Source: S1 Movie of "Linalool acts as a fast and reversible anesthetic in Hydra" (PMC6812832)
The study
The authors test how linalool, a plant-derived alcohol, affects live Hydra, small freshwater polyps with a tubular body column, a head with a ring of tentacles at one end and an adhesive basal disk at the other. They examine behaviour, health, surgery and imaging in linalool compared with ordinary Hydra medium (HM).

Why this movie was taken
It is part of the basic tests of behaviour. A polyp starved for 24 h is incubated in 1 mM linalool for 10 min, then its body column is gently squeezed with fine forceps. No fluorescent marker is described for this test; the view is greyscale transmitted light. The strain is not stated for this movie (the study mainly uses Hydra vulgaris AEP). The caption describes an HM control on the left and linalool on the right, but the frames supplied show one panel, labelled 1mM Linalool. The printed clock runs from 0 s to 4 s; the file repeats frames, with about 4 distinct. Scale bar 1 mm.

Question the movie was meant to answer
How, if at all, does the body of a polyp in linalool respond to a pinch?

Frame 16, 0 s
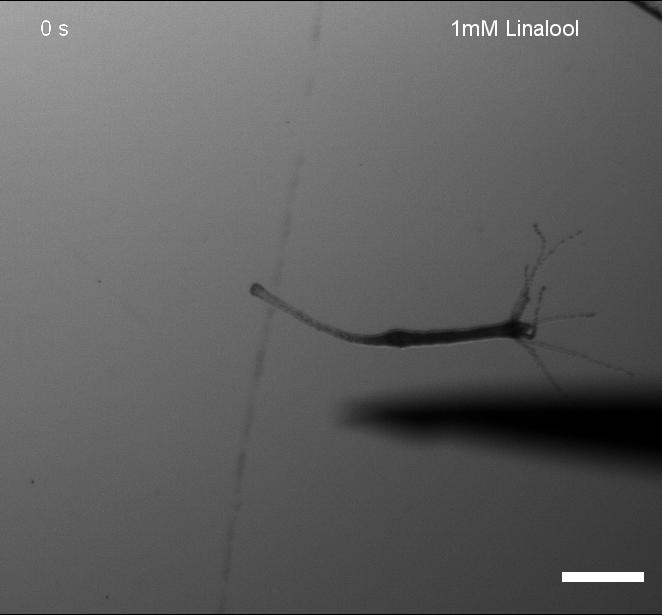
The animal is a starved Hydra polyp after 10 min in linalool, extended and not yet pinched. Its body is a two-layered epithelial tube around a gut cavity. In Hydra generally, ectodermal epitheliomuscular cells carry lengthwise contractile fibres that shorten the column, while endodermal cells carry circular fibres that narrow and lengthen it. A diffuse nerve net helps coordinate the two layers, and a firm pinch normally excites the ectoderm along the whole column. The polyp in plain medium shown earlier in this file sets the standard: its column falls from about 2.3 mm to 1.3 mm within a second of being gripped and to about 0.8 mm a second later, while several tentacles stay about 1 mm long. Column length is therefore the measure to watch. The pinch tests the whole chain, from mechanical sensing through conduction to muscle, and a failure alone would not show which link linalool blocks.

At present the longitudinal muscle is evidently not strongly contracted: the column stretches about 3.5 mm, from the small basal disk through a slender, paler peduncle to the denser gastric region and head. The tentacles are spread, their beaded outline fitting clusters of stinging cells mounted in battery cells. A slight swelling where the gastric region meets the peduncle lies in the budding zone and might be an early bud. The forceps are close but out of focus and show no sign of gripping the column. This extended posture also occurs in untreated polyps, so it does not by itself demonstrate anaesthesia.

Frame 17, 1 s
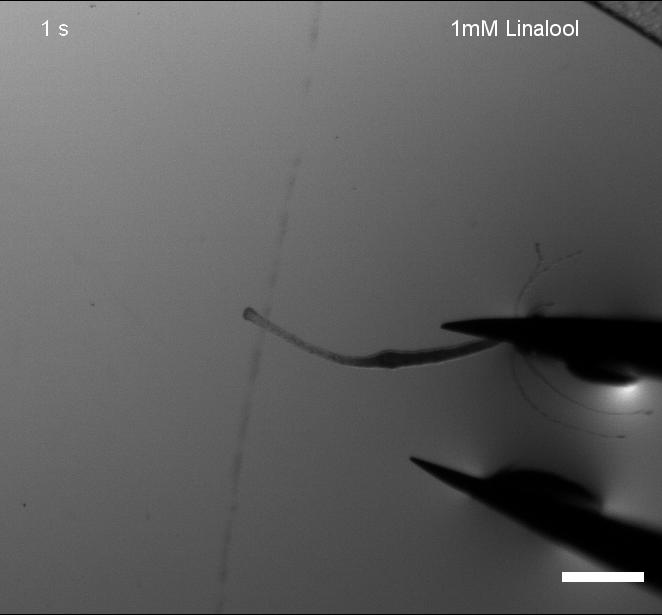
The polyp stays extended as the forceps arrive: its longitudinal muscle has not fired a visible contraction. Foot, peduncle and swelling keep their spacing, and foot and swelling shift together with specks on the dish, so the dish moved and the animal neither crawled nor shortened.

Only the head end is disturbed. The upper column bends slightly toward the forceps arm that now hides the head, and the tentacles on the open side sweep into long, smooth arcs. They look passively bent, by water pushed aside or by contact with the arm, since active withdrawal would have shortened and thickened them. Some apparent lengthening could be stretch or a change in tilt.

The forceps are still open, so this is not yet the pinch. The polyp in plain medium also stayed extended while forceps came alongside its column, so this quiet does not yet separate a linalool-treated polyp from a normal one. Contact with the tentacles is unproven, and the hidden head could be reacting unseen.

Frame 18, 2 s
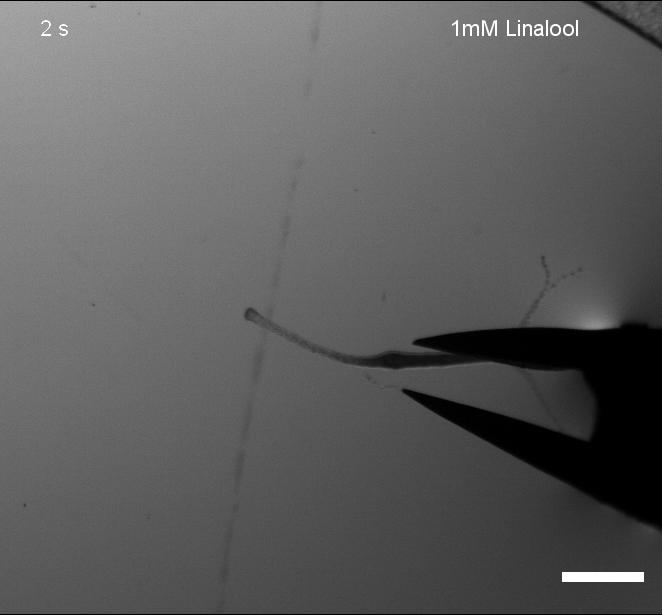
The polyp still shows no withdrawal, even with the forceps narrowing around its upper column. Foot and swelling hold their places, and the visible tentacles still point back to a head hidden about as far from the swelling as before, so the longitudinal muscle has not shortened the column by any obvious amount. The upper column has flattened out of its bend alongside the nearer arm, and the tentacles on that side have shifted the same way. This looks like passive displacement of soft tissue, since a contraction would also thicken the column and draw the head toward the foot.

The tentacles remain long. Their battery-cell beading is clearer, which could mean slight recoil from stretch or simply better focus. A fine beaded thread by the free tip may be a dragged tentacle or a strand carried in on the forceps, since its attachment is hidden.

The tips are still roughly 0.6 mm apart, about three column widths, so no squeeze is visible yet. The polyp in plain medium was equally still with a forceps arm over its foot end, so the quiet remains what any unpinched polyp might show.

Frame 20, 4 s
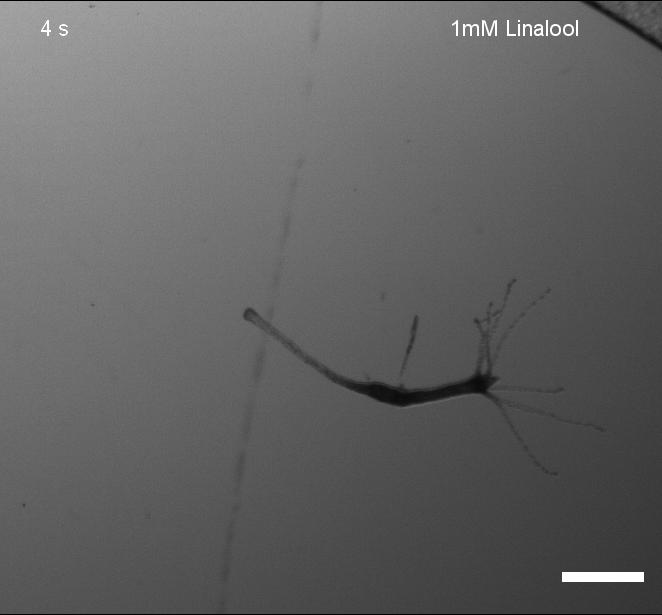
The polyp has now been gripped and has not balled up. At 3 s the forceps had closed to about 0.4 mm, one tip lying against the column just headward of the swelling and pushing it aside with no drawing-in of the body; the final closure falls between 3 and 4 s. With the forceps gone at 4 s, the foot has not moved, the foot-to-swelling stretch is unchanged at about 1.9 mm, and the whole column is still about 3.2 mm long. At the same moment the polyp in plain medium had already lost nearly half its length. The spread tentacles, many over 1 mm, say less, because that contracted polyp kept tentacles of similar length.

The tissue did change where it was gripped. The column now bends about 0.25 mm headward of the swelling, having been pushed some 0.4 mm sideways, and it has thickened there from about 0.18 mm to more than 0.2 mm. The swelling-to-head part is shorter, about 1.1 mm instead of 1.3 mm. A contraction confined to the gripped zone would produce this, but so could squashing, recoil or tilt. What is missing is the coordinated ectodermal contraction of the whole column; linalool could be acting on sensing, conduction or muscle.

A beaded process about 0.8 mm long stands off the column at the bend. It was first seen at 3 s, beside a forceps tip, and was not on the column at 0 s, so it is probably a torn or stuck strand rather than a bud's tentacle.

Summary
A Hydra polyp is a two-layered epithelial tube. In Hydra generally, ectodermal longitudinal fibres shorten it, endodermal circular fibres narrow and lengthen it, and nerve-net and epithelial conduction coordinate them, so a firm pinch triggers rapid balling up of the column.

After 10 min in linalool, this polyp begins extended, about 3.5 mm long with its tentacles spread (0 s). As the forceps arrive and narrow, the upper column and tentacles are pushed about, but the visible body does not withdraw (1 and 2 s). At 3 s the tips are about 0.4 mm apart with one against the column just headward of the swelling; the last of the closure falls between 3 and 4 s. At 4 s the forceps are gone and the column is bent and slightly thickened at the gripped zone, yet it is still about 3.2 mm long, and it stays so at 5 s.

The polyp in plain medium, shown first in the same file, is equally still while the forceps approach. It then shortens from about 2.3 mm at 3 s to 1.3 mm at 4 s and 0.8 mm at 5 s. Its tentacles stay about 1 mm long, so the lost response is shortening of the column.

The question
Largely answered for these two animals. The polyp in plain medium loses more than half its length within 2 s of the grip; the polyp in linalool loses about 5%, all of it between swelling and head. A full withdrawal and recovery hidden between frames is unlikely, since the control is still contracted at 5 s. Neither animal is shown at full closure, so grip force cannot be compared, and this is one polyp per condition.

The movie cannot show which step linalool blocks, but two other movies of the study narrow it. Nerve-free polyps also ball up when pinched in plain medium and fail to in linalool, so the lost response does not need neurons. In polyps with an epithelial calcium reporter, a pinch in plain medium lights the whole column, whereas in linalool the signal stays local, near the pinch. Failed spread through the epithelium is therefore a good candidate, although local calcium could also come from crushed cells. Nerve-free Hydra can carry excitation along the body, at about 1.8 cm/s against 5.7 cm/s in normal animals (PMC10770230), fast enough to cross this column in about 0.2 s. Recovery after washout is not tested here.

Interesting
1. After the pinch the column is thicker at the gripped zone, just headward of the swelling, and the swelling-to-head part is about 0.2 mm shorter at 4 and 5 s, while the foot-to-swelling part is unchanged. This could be a local contraction that failed to spread, or squashing, bending or tilt. Confidence is moderate in the change and low in the cause. Pinches of measured force with a muscle calcium reporter, plus direct electrical stimulation beside and far from the electrode, could separate conduction block from muscle block.

2. The basal disk holds its place while the column is pushed sideways, and at 5 s it still moves with the dish. Foot attachment persists while the withdrawal response is suppressed, as expected if adhesion depends on the secreted proteinaceous glue of basal disk cells (PMC5080974) rather than on muscle activity. Confidence is high that the foot stayed put, low on the mechanism. Detachment force could be measured in linalool and in plain medium.

3. A beaded process about 0.8 mm long appears beside a forceps tip at 3 s and remains beside the column at 5 s. A bud's tentacle is unlikely, because nothing like it stands on the swelling at 0 s. It is probably a torn tentacle or a strand carried by the forceps. Confidence is moderate. Higher magnification, and counting tentacles before and after, would show whether it came from this animal.

